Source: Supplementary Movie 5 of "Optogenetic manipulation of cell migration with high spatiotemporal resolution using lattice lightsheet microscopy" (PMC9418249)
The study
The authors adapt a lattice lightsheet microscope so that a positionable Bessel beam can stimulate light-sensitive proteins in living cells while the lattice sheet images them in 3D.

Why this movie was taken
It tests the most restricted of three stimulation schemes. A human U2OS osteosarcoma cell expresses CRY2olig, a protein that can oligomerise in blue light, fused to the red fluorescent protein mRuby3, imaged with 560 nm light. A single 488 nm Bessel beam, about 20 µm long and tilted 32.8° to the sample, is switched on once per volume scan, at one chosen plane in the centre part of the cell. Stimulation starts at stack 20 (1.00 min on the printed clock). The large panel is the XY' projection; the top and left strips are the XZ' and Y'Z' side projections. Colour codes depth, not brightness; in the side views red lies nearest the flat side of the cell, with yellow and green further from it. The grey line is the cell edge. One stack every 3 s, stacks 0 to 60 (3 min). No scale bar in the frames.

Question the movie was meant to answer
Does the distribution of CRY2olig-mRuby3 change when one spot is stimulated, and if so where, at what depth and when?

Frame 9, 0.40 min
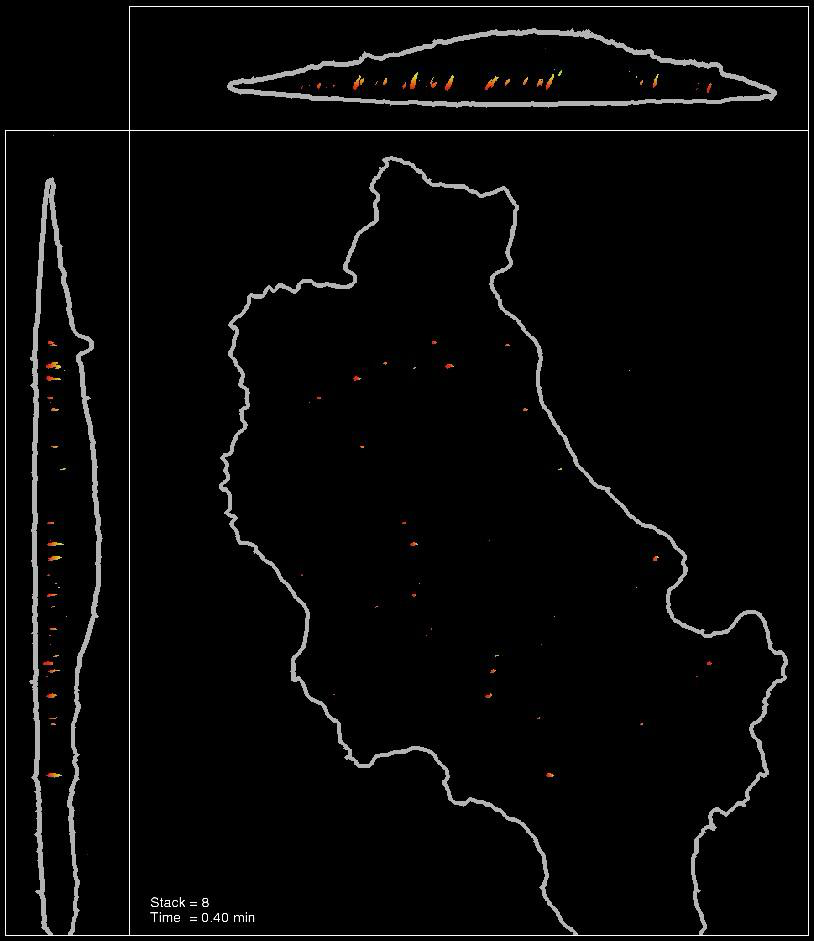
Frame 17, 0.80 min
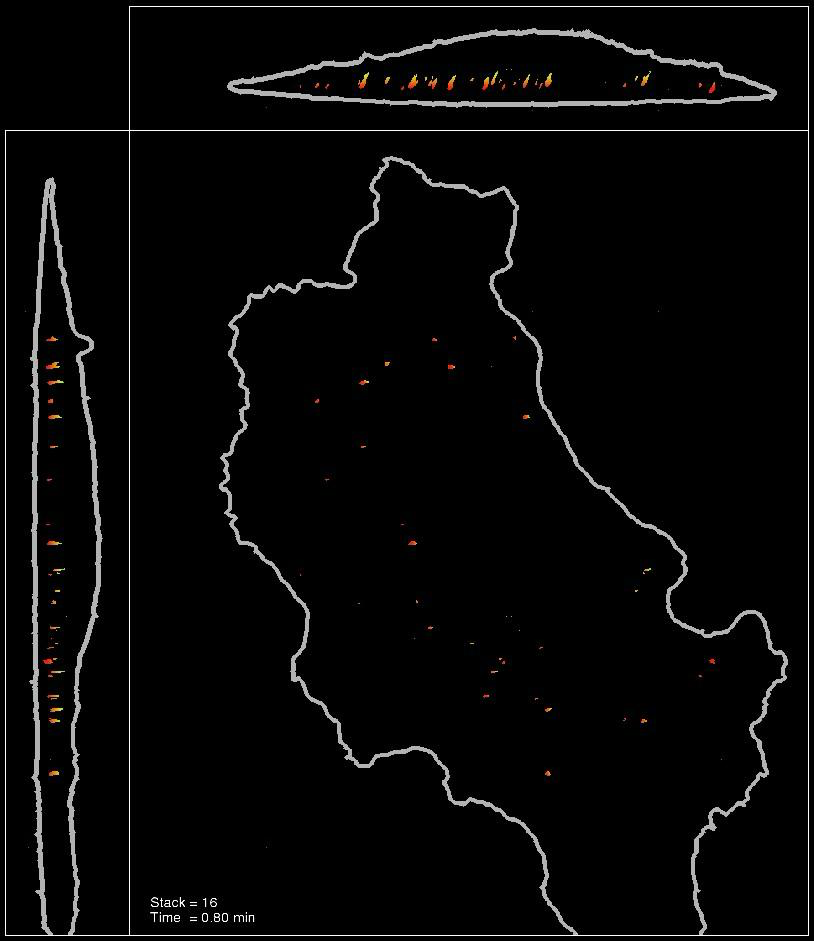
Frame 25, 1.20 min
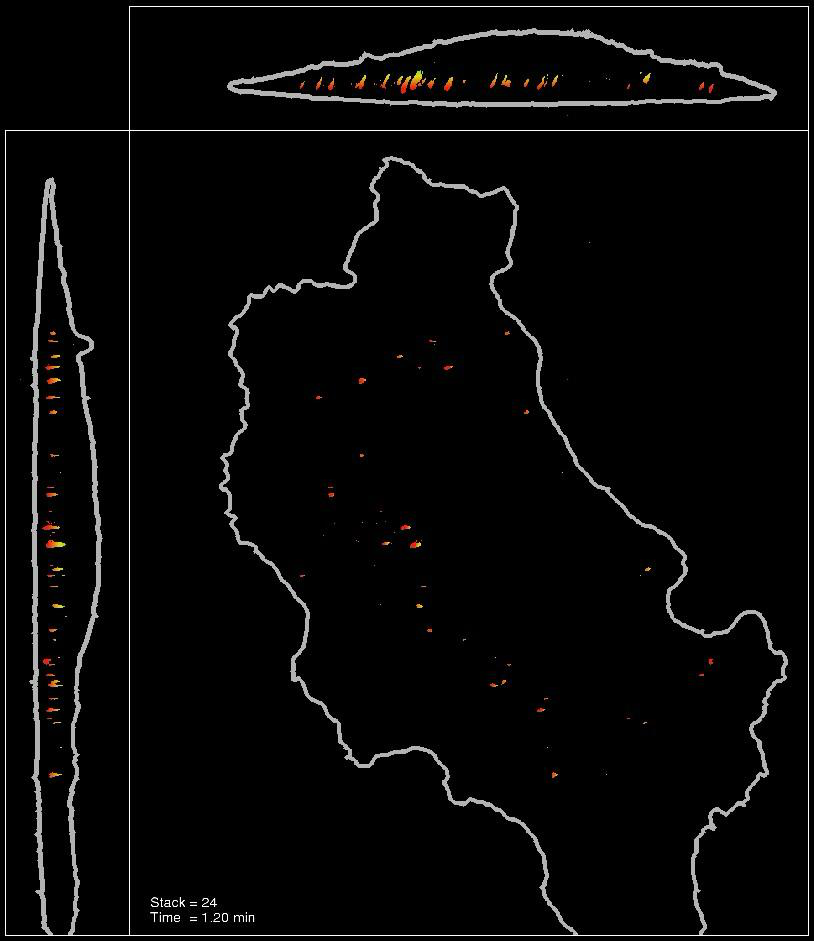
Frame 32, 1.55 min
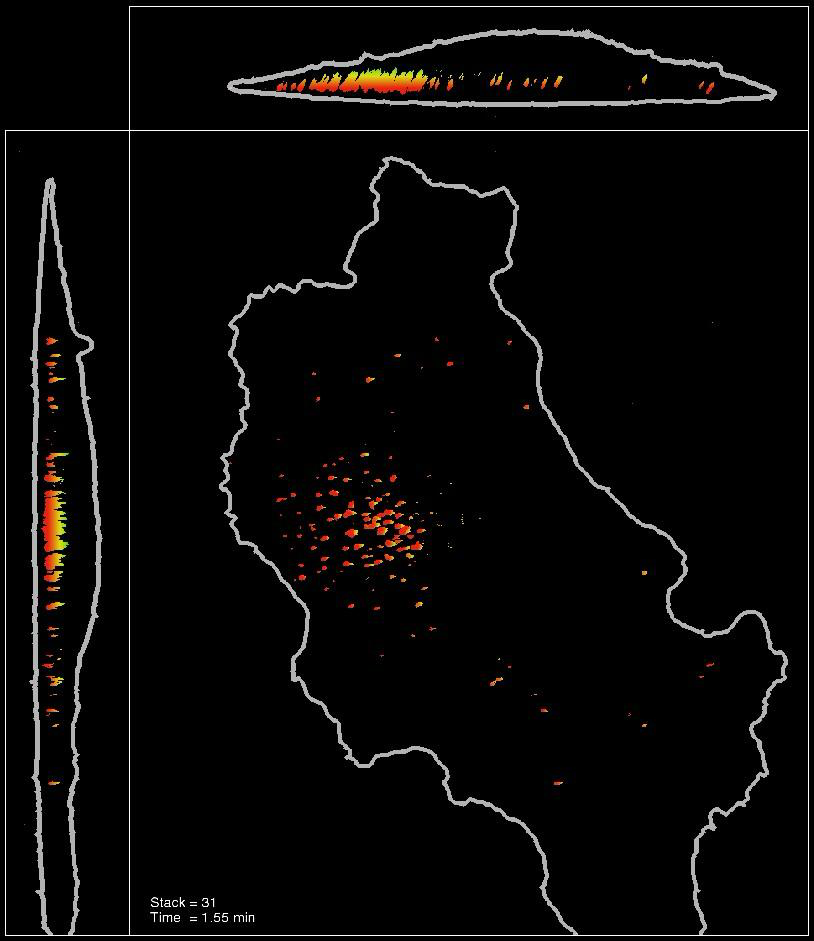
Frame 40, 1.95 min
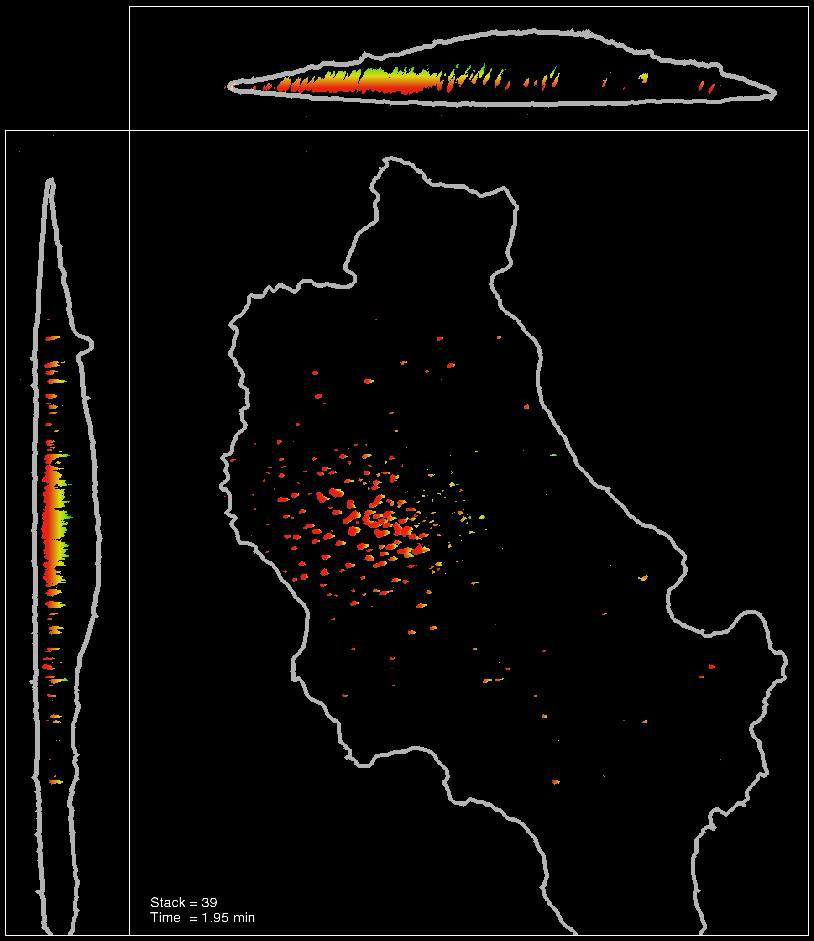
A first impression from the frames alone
A few faint existing bodies grow first, then dozens of new clusters appear about 15 s after the first pulse. Seen: from 1.00 to 1.20 min the main gain is in a few bodies, including an old punctum, a previously intermittent speck beside it and an isolated one nearer the cell edge. The cytoplasm between them is nearly empty until fine specks show at 1.20 min; from 1.25 to 1.45 min it fills with dozens of clusters. Inference: existing oligomers may act as seeds that capture activated protein until its concentration is high enough for widespread new nucleation, giving two kinetic phases. Alternatively, many small clusters grow gradually and cross the display threshold together.

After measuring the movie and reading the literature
Apparent cluster burst partly reflects a display threshold
When one spot of a cell is lit blue, a few spots seem to grow first and dozens seem to appear about 15 seconds later, but both published raw brightness curves from near the beam start rising within about two scans, so much of the burst is probably dim sites crossing a display cut-off together, with some real speeding-up of growth.

The deciding test, raw traces of the named bodies and the new sites, cannot be run from published material. What follows is the best reading without it, for one cell.

CRY2olig molecules stick together in blue light; the question was whether they first join old aggregates and only later nucleate new ones. The sequence is in the pixels. There are 4-8 bodies near the beam during the first 12 s, 26 at 15 s and 76 by 27 s, and until 12 s most displayed area is on sites already lit before stimulation. The details are weaker than described: only 1 of 3 named bodies, an intermittent speck, clearly grows early; the old punctum stays within its baseline for about 6 s. Sites with no or one earlier sighting also light at 6-9 s.

The movie alone cannot say why. Colour codes depth, and dim cytoplasm is drawn black, so a site near the cut-off will seem to grow first and many dim sites rising together will seem to burst out. Fig. 3b gives counts from this same cell. Both near-beam traces (2 of 2) rise from low flat baselines within about two scans and reach the brightness of a displayed pre-existing cluster at about 9-15 s. Raw planes show haze and faint patches at 12 s. The cut-off itself is inferred.

Some results go against a pure display effect. The raw curves steepen at 12-18 s, so acceleration is real; its cause is untested. Cluster 3, farther off, is flat until about 40 s, so delay away from the beam is real. Position contributes: onset rises modestly with distance (rho 0.40), though one site 60-80 px out shows at 6 s.

Seeding gets little support elsewhere. In 5 of 6 unthresholded cells new sites rose level with or ahead of old puncta; the 0.5 nW cell leans the other way. In the fan movie the first stimulated stack gains about ten times more area at new sites than at old. These cells had a different, larger stimulus and few old puncta, so they cannot exclude seeding here.

I conclude that the observation is real as displayed, that seed-then-nucleate is not supported, and that the reader's own alternative, gradual growth across the threshold, is about 70% likely as the main cause, with real acceleration on top. The source paper already reports the staggered onsets. Nearest other work opened shows concentration-dependent assembly and gradual CRY2olig build-up. What is left is a slim, untested chance that one speck captured protein preferentially.

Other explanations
1. Existing oligomers act as seeds, then widespread nucleation (first reader's). For: the speck at (403,524) grows before near-beam sites that were empty; in the 0.5 nW cell of Movie 1 the 5 old sites rise 18, 38, 38, 40 against 11, 19, 22, 30 for new sites in stacks 21-24, though some may be bright streaks. Against: the old punctum stays in its baseline range for 6 s; sites with no or one earlier sighting light at 6-9 s; both near-beam raw traces rise from low flat baselines; in 5 of 6 unthresholded cells old puncta do not lead; in Movie 3 at the first stimulated stack old sites gain about 20 px and new sites about 200 px. About 12%. 
2. Distance from the beam sets the order. For: two early bodies are about 14 and 32 px from the cross, and onset rises with distance; the authors read Fig. 3b this way. Against: empty sites 5-15 px away show only at 15-18 s, one site 60-80 px out shows at 6 s, and rho is only 0.40. Contributes; not sufficient. 
3. Cooperative lag before any visible nucleation. For: upward bend in Fig. 3b at 12-18 s; slower rise at 0.5 nW than at 1-2 nW, but one different cell per power. Against: rise visible at 3-6 s in both near-beam traces. Acceleration yes, silent lag no, at those two sites. About 15% that it is the main cause. 
4. Noise, drift or a splice: not supported; far puncta steady, change smooth.

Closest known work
PMC9418249 (source, opened): nearest. Same cell, unthresholded traces, distance-ordered onsets; no seeding claim. 
PMC5482817 (passages opened): compares CRY2 clustering modules including CRY2olig; assembly kinetics and efficiency correlate with intracellular concentration, and CRY2olig accumulates at particular nuclear sites immediately after light. Differs: 1 s whole-field-type exposure, no test of old cytoplasmic puncta, no single-beam 3D stimulation. 
PMC5601944 (passages opened): CRY2(E490G), i.e. CRY2olig, clusters under pulses every 5 s, half time 56 s; large clusters persist at least 1 h in dark, suggesting secondary contacts. Differs: diffuse before light, no old-versus-new comparison. 
PMC9457612 (abstract only): centrosome nucleates a different condensate; kin of the seeding idea. 
Left as new: only the possible early capture by one speck, untested.

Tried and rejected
Counting old and new sites in the thresholded movie shows the order but cannot separate seeding from thresholding, because a site near the cut-off must show growth first. Matching Fig. 3a clusters to movie coordinates to set the cut-off was rejected: the silhouette has a different aspect, so the match is too rough. A colour-based count on Movie 2 returned zero because that movie is greyscale; I replaced it with a raw-intensity comparison. There, old groups are small (2-6 sites), the images are 8-bit with bright sites near saturation, and fixed windows lose moving puncta; all three lower the apparent gain of old puncta and so favour my reading. The dose test across Movie 1 is confounded by one different cell per power. Searches for CRY2olig seeding, optoDroplet lag and local capture found no direct match.

